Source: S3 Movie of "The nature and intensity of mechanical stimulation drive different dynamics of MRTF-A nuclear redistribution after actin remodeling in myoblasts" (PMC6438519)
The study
The authors apply mechanical stimulation to C2C12 mouse myoblasts, either local force through magnetic beads or global stretch of the substrate, and follow over time the actin cytoskeleton and the location in the cell of MRTF-A, a cofactor of the transcription factor SRF that binds actin monomers.

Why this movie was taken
It is an example from the live stretching experiments. Cells transfected with MRTF-A-GFP (green; brightness reports where the tagged protein is) sit on a fibronectin-coated PDMS disk. The disk is stretched in under 5 s to a 30% increase in area, then held stretched. Time is counted from the stretch. Single green channel, 20x air objective, inverted fluorescence microscope. There are 11 frames; the printed clock runs from 11 to 114 min, and the paper states that each position was imaged every 5 to 10 min. Printed scale bar 20 µm. The authors score each cell as mainly nuclear, homogeneous or mainly cytoplasmic; only cells expressing the plasmid are green.

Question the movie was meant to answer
How is MRTF-A-GFP distributed between nucleus and cytoplasm in a cell held under 30% strain, and does this distribution change with time?

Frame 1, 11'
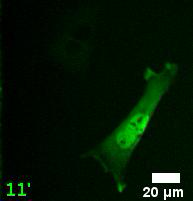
The system is a C2C12 myoblast gripping fibronectin through integrin adhesions, with an actin cytoskeleton that carries the load when the substrate is stretched. MRTF-A links that cytoskeleton to transcription. From other work, G-actin binds its RPEL motifs, which masks its import signal and promotes its export, so a large monomer pool keeps it cytoplasmic; when polymerisation depletes monomers, MRTF-A accumulates in the nucleus and activates SRF targets [PMC4963197]. The experiment asks whether a single sustained 30% stretch shifts this balance, and whether the shift lasts.

Eleven minutes after stretch, the expressing cell is still spread and spindle-shaped, anchored by tapered or flared ends. MRTF-A-GFP is about twice as bright over the nuclear region as in the adjacent cytoplasm, so I would score it mainly nuclear. Dark inclusions there are probably nucleoli excluding the protein. The bright zone is about 30 µm long and two-lobed, long for one myoblast nucleus, so a second nucleus is possible, and widefield light cannot exclude a thickness contribution. Two touching neighbours are barely above background, presumably expressing little, and each shows a darker oval in the place of its nucleus. I follow the nearer, slightly brighter one. Without a pre-stretch frame, the main cell's enrichment cannot yet be attributed to the stretch.

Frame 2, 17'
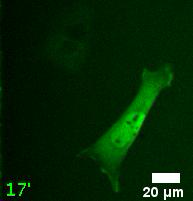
MRTF-A-GFP is beginning to leave the nucleus, but this cell is still mainly nuclear. Over six minutes the nuclear signal falls by roughly an eighth while the adjacent cytoplasm rises by about a sixth, so the nuclear excess drops from about 2.4-fold to 1.7-fold. Both lobes keep a clear outline against the cytoplasm. The background is also brighter, which flattens contrast to the eye, but the shift remains after subtracting it, and opposite changes in the two compartments fit redistribution. The dark inclusions stay crisp, so defocus is not the obvious cause.

Net export within six minutes is plausible, because MRTF-A shuttles continuously in other cells [PMC4963197]. Probably more G-actin is now binding it, favouring export and slowing re-import, as would follow if filaments depolymerised under held strain; actin is not imaged here. The patch along one edge of the upper lobe stays brightest, either retained nuclear protein or locally thick perinuclear cytoplasm.

The cell keeps its spindle shape and grip, while its ends remodel: the bright knobs at the tips fade or flatten, suggesting local protrusion turnover rather than detachment.

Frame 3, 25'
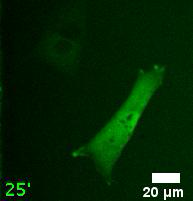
MRTF-A-GFP continues to even out between nucleus and cytoplasm, and this cell is now close to homogeneous, with a nuclear excess of only about 1.3-fold. The nuclear signal drops by about a fifth while the cytoplasm hardly changes. The lower lobe has lost its outline and merged with the adjacent cytoplasm, although its dark inclusion, probably a nucleolus, still marks the spot. The upper lobe keeps more of the remaining excess, along one edge, but stands out less.

Net export is the likely cause, probably because more G-actin is binding MRTF-A, though flattening or slight defocus (the lower inclusion is softer) could contribute. The faint neighbour shows a dim ring around a darker centre, so its protein is probably mainly cytoplasmic, as it already seemed at 11'.

The ends are pulling in: the upper flare narrows and the lower tail shortens by several micrometres, while the side process gathers into a compact bright tip. This suggests contraction with partial release of peripheral adhesions, while the cell stays elongated and attached.

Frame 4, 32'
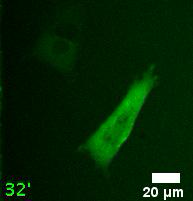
MRTF-A-GFP has moved past an even distribution, and the nucleus is now slightly poorer in it than the cytoplasm, so I would score this cell as tipping from homogeneous to mainly cytoplasmic. An elongated dim zone spans both dark inclusions, with brighter cytoplasm around it and toward the upper end. This fits one long nucleus with two nucleoli better than two nuclei. The bright edge patch beside the upper inclusion has gone, so it may have been nuclear protein rather than the thick cytoplasm I proposed.

Export is probably still outpacing import, as expected if G-actin is rising. The softer inclusions suggest some defocus, but blur alone should not darken the nucleus below its surroundings.

The cell is also contracting: both ends of the body draw in, the side process withdraws, and thin strands remain at the upper end, probably retraction fibres. Thickening may account for part of the cytoplasmic brightening. The faint neighbour again shows a dark centre within a brighter ring, supporting mainly cytoplasmic protein there.

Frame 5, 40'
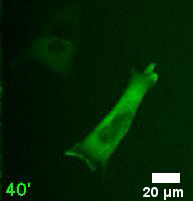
MRTF-A-GFP has now largely left the nucleus, and this cell can be scored mainly cytoplasmic. Over these eight minutes the nucleoplasm darkened until the nucleoli barely stand out from it, while the surrounding cytoplasm stayed bright, particularly toward the upper end. Focus has improved, which sharpens the nuclear outline, but the nucleus is clearly the poorer compartment. This continues the earlier trend, with export exceeding import, probably as more G-actin holds MRTF-A in the cytoplasm.

The nuclear region, about 30 µm long, is notched on one side, so my 32' preference for a single nucleus is weakened; two abutting nuclei or one indented nucleus both fit.

The cell ends have switched from withdrawal to protrusion. The lower end fans out into a dim, thin sheet with a bright curved edge, and the upper end carries bright knobs, probably ruffles or folded cytoplasm. Actin is therefore probably still assembling locally even as the nucleus loses MRTF-A. The faint neighbour remains mainly cytoplasmic.

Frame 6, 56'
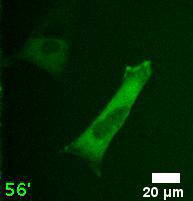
MRTF-A-GFP remains mainly cytoplasmic, and its redistribution is levelling off. The nucleus holds about half the cytoplasmic signal, nearly the same as at 40', despite an interval twice as long as the last. The nucleoli now hardly stand out, as expected once the surrounding nucleoplasm is also depleted. Import and export are probably settling into a new balance, with G-actin-bound MRTF-A held outside; the depletion has now outlasted one 16-minute interval, which does not show that it is permanent. The nuclear region's notch is shallower but still present, so one or two nuclei remains unresolved.

The cell ends keep remodelling. At the upper end, the knobs give way to a broad, thin sheet with a bright concave rim between two corners. The lower fan's bright edge has gone, leaving two pointed corners and a drawn-out tip. Such inward-curved edges suggest cortical tension between discrete adhesions. The neighbour's cytoplasm has brightened by about half since 40' while its nucleus stays depleted, so that cell is gaining signal without importing it in proportion, through more reporter or greater thickness. Both cells shift together, so that displacement is mostly drift rather than migration.

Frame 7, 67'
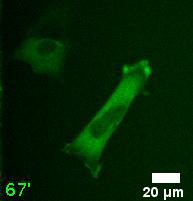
MRTF-A-GFP holds its mainly cytoplasmic distribution, which supports the plateau proposed at 56'. Over these 11 minutes the nucleus stays dimmer than the cytoplasm by about the same margin, with no sign of re-entry. Because MRTF-A shuttles in other cells, this steadiness probably reflects balanced import and export, with enough G-actin to keep most of the protein outside, rather than a halt in transport. The neighbour also remains cytoplasmic.

The periphery is still active. At the upper end, the two corners swell into bright knobs while the rim between them dims, probably because membrane and cytoplasm fold or ruffle at these sites; widefield brightness there need not mean MRTF-A recruitment. A small faint spot appears just off the upper flank, perhaps the tip of a thin process. The lower tip broadens into a small sheet with bright edges, and the side corner blunts. The ends thus remodel without visibly shifting the nuclear balance, so local edge dynamics and MRTF-A location appear uncoupled on this timescale.

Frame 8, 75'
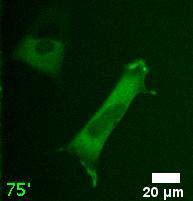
MRTF-A-GFP stays mainly cytoplasmic, so the plateau continues. The nuclear signal is essentially unchanged, at about half the cytoplasmic level. The contrast is slightly weaker because the cytoplasm has dimmed a little rather than because the nucleus has clearly filled, so this step gives no firm evidence of re-entry. The lower nucleolus is faintly discernible. The neighbour keeps its clearly depleted nucleus while its cytoplasm goes on brightening.

The cell is now extending thin processes. The spot off the upper flank has moved out about 5 µm and is joined to the body by a fine strand with a tented base, supporting the earlier guess that it was a process tip. The lower tip lengthens by several micrometres into a narrow tail, and the side corner becomes a thin filament. Local actin assembly probably drives some of this growth, while cortical tension draws in the edges between attached points. At the upper end, one knob flattens into a bright rim and the other shrinks, consistent with transient ruffling.

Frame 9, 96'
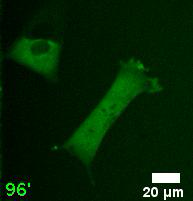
MRTF-A-GFP has returned to the nucleus, taking this cell from mainly cytoplasmic back to homogeneous. Over these 21 minutes the nuclear signal rises by about half while the adjacent cytoplasm falls by about a seventh, so the two match and the nuclear outline vanishes. Several small dark inclusions, probably the same nucleoli as before, stand out again. Their crispness, and the neighbour's still sharply depleted nucleus, argue against defocus. The cell is no wider or narrower at the nucleus than before, so the opposite changes in the two compartments fit redistribution better than a change in thickness.

Import has probably outpaced export, perhaps because actin assembly lowered G-actin and freed MRTF-A. The neighbour's cytoplasm brightens further without any nuclear return, which suggests timing set cell by cell. The nuclear depletion of the past hour was therefore reversible under unchanged strain; the long gap hides when re-entry began.

The cell also redistributes its protrusions: its upper end broadens, the flank process there widens into a small sheet and the rim breaks into short spikes, consistent with local actin assembly, while the lower tail thins to a faint strand, probably a retraction fibre.

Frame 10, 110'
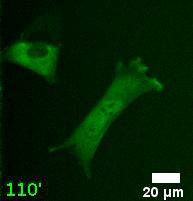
MRTF-A-GFP keeps accumulating in the nucleus relative to the cytoplasm, taking this cell from homogeneous to weakly mainly nuclear. The nuclear region now exceeds the cytoplasm by about 1.3- to 1.6-fold, less than at 11'. The nuclear signal rises by about a tenth while the cytoplasm falls more, and both ends of the long nuclear zone refill to a similar level. The cell's total signal fades slightly over the interval, but fading alone would not raise the nucleus. A second step in the same direction supports real re-entry at 96', although thickness over the nucleus could add some brightness.

Import probably still exceeds export, as expected if G-actin is falling and freeing MRTF-A; actin itself is not seen. The neighbour's cytoplasm brightens while its nucleus stays depleted, so a shared illumination or focus change cannot easily explain both cells. Under the same held strain, each cell appears to set its own balance.

The periphery is reorganising too: the upper edge splits into separate lobes, the flank sheet gathers into a thick arm, and the lower side process becomes a continuous extension. Local actin assembly and contraction probably both contribute.

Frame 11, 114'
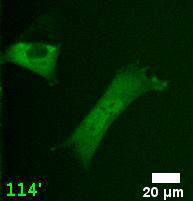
MRTF-A-GFP holds its renewed nuclear enrichment, so over these four minutes import and export look close to balance. The nuclear region stays about 1.4- to 1.7-fold brighter than the cytoplasm, and I would score the cell weakly mainly nuclear. The neighbour's nucleus is still depleted, at well under half of its cytoplasm.

The cell ends turn over faster than the nuclear balance. The upper lobes collapse into a dim, thin margin with a small spot left beyond it, and the flank arm flares into a forked sheet with bright tips. The lower tail shortens by about 5 µm, while the side process thins behind a tip that stays in place, probably a retraction fibre still adhered.

Overall, under constant strain this cell went from nuclear to cytoplasmic and partly back, so sustained stretch does not fix MRTF-A's location. A changing G-actin pool probably drives this, but without actin imaging, a pre-stretch frame or an unstretched control, spontaneous fluctuation remains possible.

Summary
MRTF-A shuttles between nucleus and cytoplasm. From other work, G-actin binding masks its import signal and promotes export, while monomer depletion lets it accumulate in the nucleus and activate SRF [PMC4963197]. Its location can therefore report the actin balance, though actin is not imaged here, and phosphorylation can also shift it [PMC4963197].

Under held 30% strain, the main myoblast began mainly nuclear, with about twice as much MRTF-A-GFP signal over the nucleus as in nearby cytoplasm at 11' and 1.7-fold at 17'. It was nearly homogeneous at 25' (1.3-fold) and tipped toward cytoplasmic at 32' (0.8). From 40' to 75' the nucleus held about half the cytoplasmic signal. MRTF-A-GFP then re-entered, reaching evenness at 96' and a 1.3- to 1.7-fold nuclear excess at 110' to 114', weaker than at 11'. Net export and later net import are the simplest explanation, probably driven by a rise and then a fall in G-actin.

The cell stayed spindle-shaped and attached. Its ends drew in by 32', then repeatedly extended sheets and processes, and its upper end broadened late. The followed neighbour was very faint at first, but its nucleus was darker than its cytoplasm throughout. A second, fainter neighbour touching it also had a dark nucleus.

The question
The movie answers the question partly. In this cell the distribution clearly changes under constant strain: nuclear enrichment at 11' to 17', near evenness at 25', nuclear depletion at 40' to 75', and partial return at 96' to 114'. The clearest comparison is 11', 56' and 96'. The neighbour's persistently depleted nucleus shows that the cycle was not shared by all cells, and argues against a field-wide focus effect.

The movie does not show that stretch caused the early enrichment or the later changes. It has no pre-stretch frame or unstretched control, and only one cell passes through all three states. In the study's other movies at 10% stretch, one cell gains nuclear MRTF-A-GFP by about 23' and has lost it by 70', while another stays cytoplasmic until past 50' and then evens out, so the timing differs between cells. In other cells, pillar forces raised by a single stretch relax over 10 to 20 min [PMC4346610], which would fit an early nuclear phase that then decays, but this link is a guess here. The gap from 75' to 96' hides when re-entry began.

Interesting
1. The followed neighbour's cytoplasm brightens roughly eight- to ninefold from 11' to 114' while its nucleus stays depleted. The main cell loses about a quarter of its signal over the same time and the second neighbour stays dim, so illumination is not the cause. The reporter may be accumulating, or the cell may be thickening. Confocal stacks with a co-expressed inert fluorescent protein, with and without cycloheximide, would separate these.

2. The nuclear region is about 30 µm long and notched, roughly twice the length of the neighbour's nucleus. Its upper part holds more MRTF-A-GFP at 11' to 25', but both parts refill equally at 110' to 114'. If these are two nuclei, they may have differed in export or retention early on. I am unsure, because thickness could mimic this. A live DNA dye and photobleaching of each lobe would test it.

3. The cell edges keep remodelling while the nuclear balance holds at 40' to 75', so local protrusion may barely alter the G-actin pool that MRTF-A senses. My confidence is moderate for this one cell. Imaging actin together with MRTF-A, while locally activating Rac, would test it.

